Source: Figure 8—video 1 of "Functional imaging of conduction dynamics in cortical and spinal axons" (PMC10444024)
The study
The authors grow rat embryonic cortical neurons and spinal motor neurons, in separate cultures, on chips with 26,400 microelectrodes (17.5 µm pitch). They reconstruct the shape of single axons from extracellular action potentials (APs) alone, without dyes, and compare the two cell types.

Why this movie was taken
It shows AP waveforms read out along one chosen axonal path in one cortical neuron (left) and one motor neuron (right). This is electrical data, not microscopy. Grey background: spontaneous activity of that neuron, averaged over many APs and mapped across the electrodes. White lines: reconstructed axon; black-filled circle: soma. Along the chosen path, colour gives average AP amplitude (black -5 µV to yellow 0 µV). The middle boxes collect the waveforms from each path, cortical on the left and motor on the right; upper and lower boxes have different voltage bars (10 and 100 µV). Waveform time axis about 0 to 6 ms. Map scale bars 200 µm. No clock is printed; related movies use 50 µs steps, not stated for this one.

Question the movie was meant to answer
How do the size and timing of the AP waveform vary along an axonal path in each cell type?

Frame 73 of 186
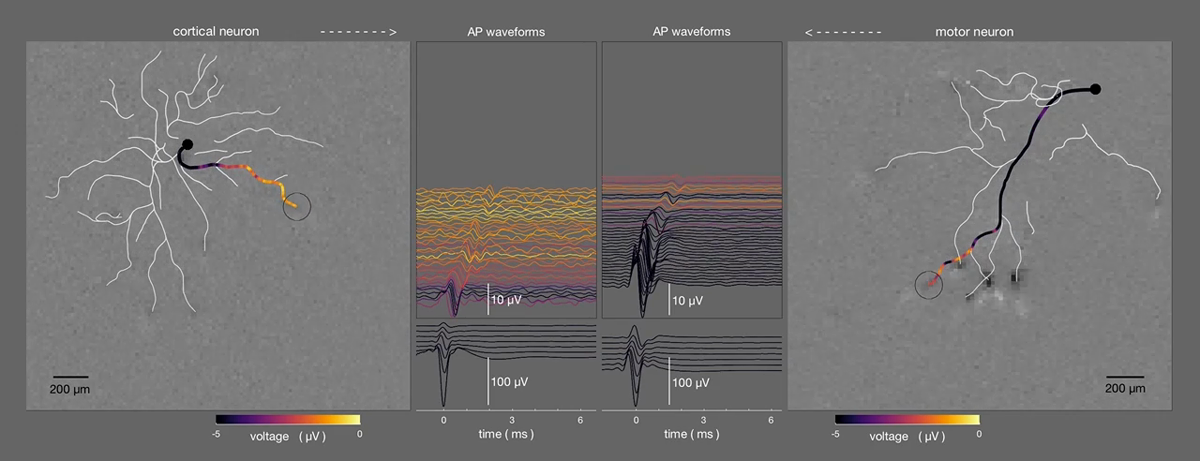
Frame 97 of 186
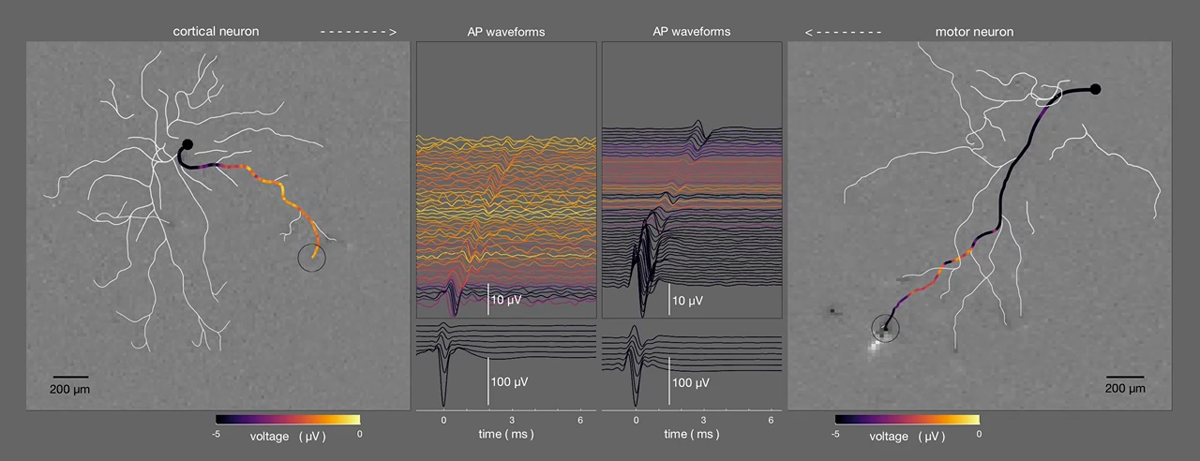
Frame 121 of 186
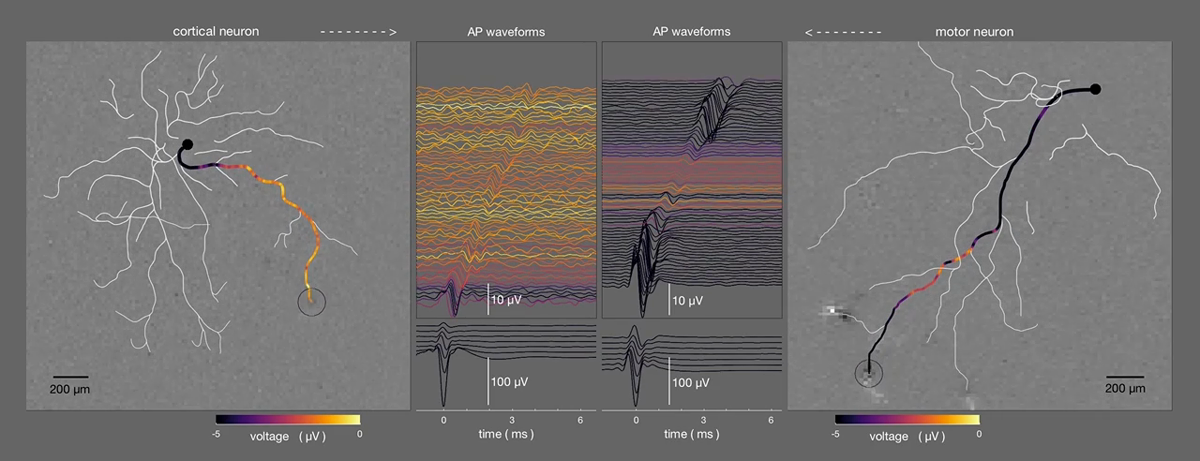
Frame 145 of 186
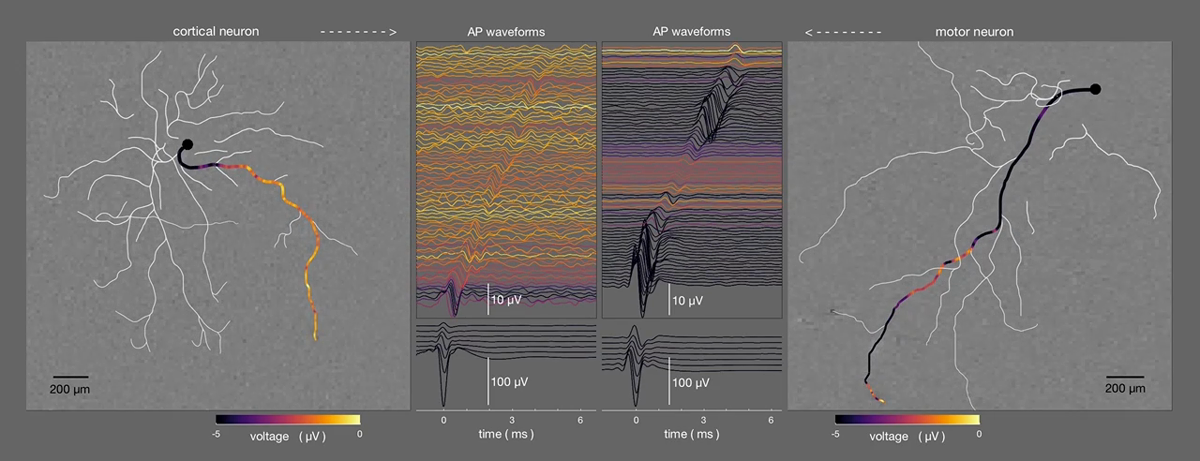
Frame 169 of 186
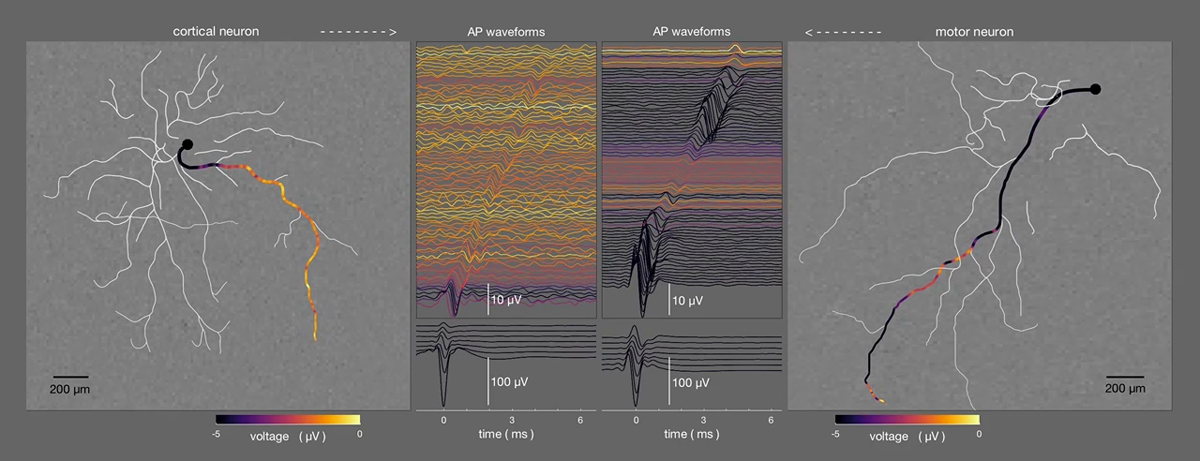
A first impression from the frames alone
One site is active twice: an early stationary sink, then a second source-then-sink as the side branch arrives. Seen: a small sink appears alone by about frame 90 and stays in place to about frame 106, with no traced axon there. The same place then becomes a strong source (frames 112-121) and a sink again (frames 127-149) as the side branch is traced to it. A single passing AP normally gives source-sink-source, so an early sink followed by a full source-sink sequence suggests two arrivals. The frame step is roughly 40 µs if waveform times near frames 73, 97 and 121 (about 2, 3 and 4 ms) share the movie clock, so the arrivals are about 1-1.5 ms apart. Inference: two branches of one axon with different delays could meet here, or a second cell could fire at a fixed delay through a synapse or by spike-sorting contamination. The gap is short for a chemical synapse with low jitter, but cannot exclude one.

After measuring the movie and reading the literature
Early dark spot may be a filter echo
At one spot on a motor axon an early signal appears about a millisecond before the nerve impulse arrives; it does not look like a second arrival, and its shape fits, without proving, an echo made by electronic filtering before a broad impulse.

The observation is real; its proposed meaning is not supported. In the motor neuron, an isolated site left of the distal path darkens before any traced axon reaches it. Darkening starts about frame 73-76, earlier than reported, and deepens in place until about frame 103. The place then becomes a strong source and flips to a sink at frame 127 as the side branch is traced to it. The early signal is about 34 times the spread of control patches, though only about 8 times that of this noisier electrode.

Two separate arrivals are unlikely. A second neurite should bring its own leading source and some movement. Here the early sink is a slow ramp, centred within 2.6 pixels of the later source, with a constant strength ratio of about -0.2 across distance. One compact generator fits better. This does not say whether the early part is real current or filtering.

The sequence was found at 2 sites in 2 motor neurons: here and in Figure 6-video 2, one of three other movies opened. It was not seen at the second site under the one usable stimulation.

My preferred cause, a time-symmetric high-pass filter, is inferred. The decisive test, unfiltered single trials, cannot be run from movies. For it: both sites have broader sources (0.30 and 0.40 ms at half height against 0.20 ms elsewhere) and dips of 18% and 15% of peak against about 4%. Noise in both spontaneous averages falls below about 350 Hz, more than the stated 0.3-100 Hz on-chip filter suggests. A 300 Hz zero-phase model, fitted only to the later waveform, predicted 60-80% of the early part at the main site with correlation 0.97, and over 90% of its mean at the second site with correlation about 0.76.

Against it: refiltering the stimulated trace did not create the dip. The model overpredicts depth at 400 Hz and gives the wrong shape for one control group. A scan of the whole second array showed no trend of dip with width. The two sites were selected because they showed the dip. Stimulated data also carry a low-frequency roll-off, and the sorter paper lists 100 Hz, not 300. I therefore put the filter reading at about 65%.

Figure 8A plots waveforms only from the chosen path, and the text read does not mention the site. Filter distortion of spikes is already known. What remains is a caution: activity before an axonal AP in such averages should be checked in unfiltered single trials.

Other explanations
(a) Genuine slow inward current at the branch end or hub before the AP (about 13%). For: same generator as the source, two neurons, absent in stimulation III, refiltering of that trace fails to create it. Against: an approaching AP should give a local source; the filter model predicts the early shape. (b) Second cell through a synapse or sorting contamination (about 9%). Against: centroid within 2.6 px and no source-sink of its own. Not excluded without single trials. (c) Two branches with different delays, the first reader's leading idea (about 6%). Against: no leading source, no movement, slow ramp, same spatial profile as the later source, again at the largest local source in a second neuron. (d) Averaging residue of a preceding burst spike (about 5%): should appear across the arbor, where only about -0.04 is seen. Untested, as spike times are not given. (e) Random noise or compression (about 2%): the dip is about 34 control sd and spatially graded, though only about 8 sd of this noisier electrode.

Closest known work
Nearest opened: PMC5373639 (passages). Same: high-pass filters change extracellular spike shape. Differs: it deals with nonlinear-phase filters and recommends zero-phase ones; the passages read do not treat a leading lobe in axonal averages. What is left as new is only a candidate instance (2 sites, 2 neurons) of a filter lobe in an axonal average; no new biology. PMC5250656 (search abstract only, not opened): biphasic spike-triggered LFP attributed to a high-pass filter; different signal. PMC5897014 (passages opened): the sorter used here; third-order Butterworth high-pass, 100 Hz in its table, not 300; direction not stated in the passages read, so it does not confirm the filter inferred here. PMC5633342 (passages opened): earlier single-axon tracking on microelectrode arrays; no early stationary sink in the passages read.

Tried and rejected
Array-wide pre-dip scans without alignment gave deep values at other places too, many of them noise, earlier sinks or overlaid lines; I replaced them with peak-aligned medians, chosen after seeing the scans. In a check wider sources did not have deeper dips in the array-wide bins (medians -0.43 to -0.58 µV, no trend), which does not support a general width rule. Refiltering stimulation III failed to reproduce the dip. Control fits were mixed. Far field of the main front was not favoured because the sink is local and fixed. The first script failed on an import.

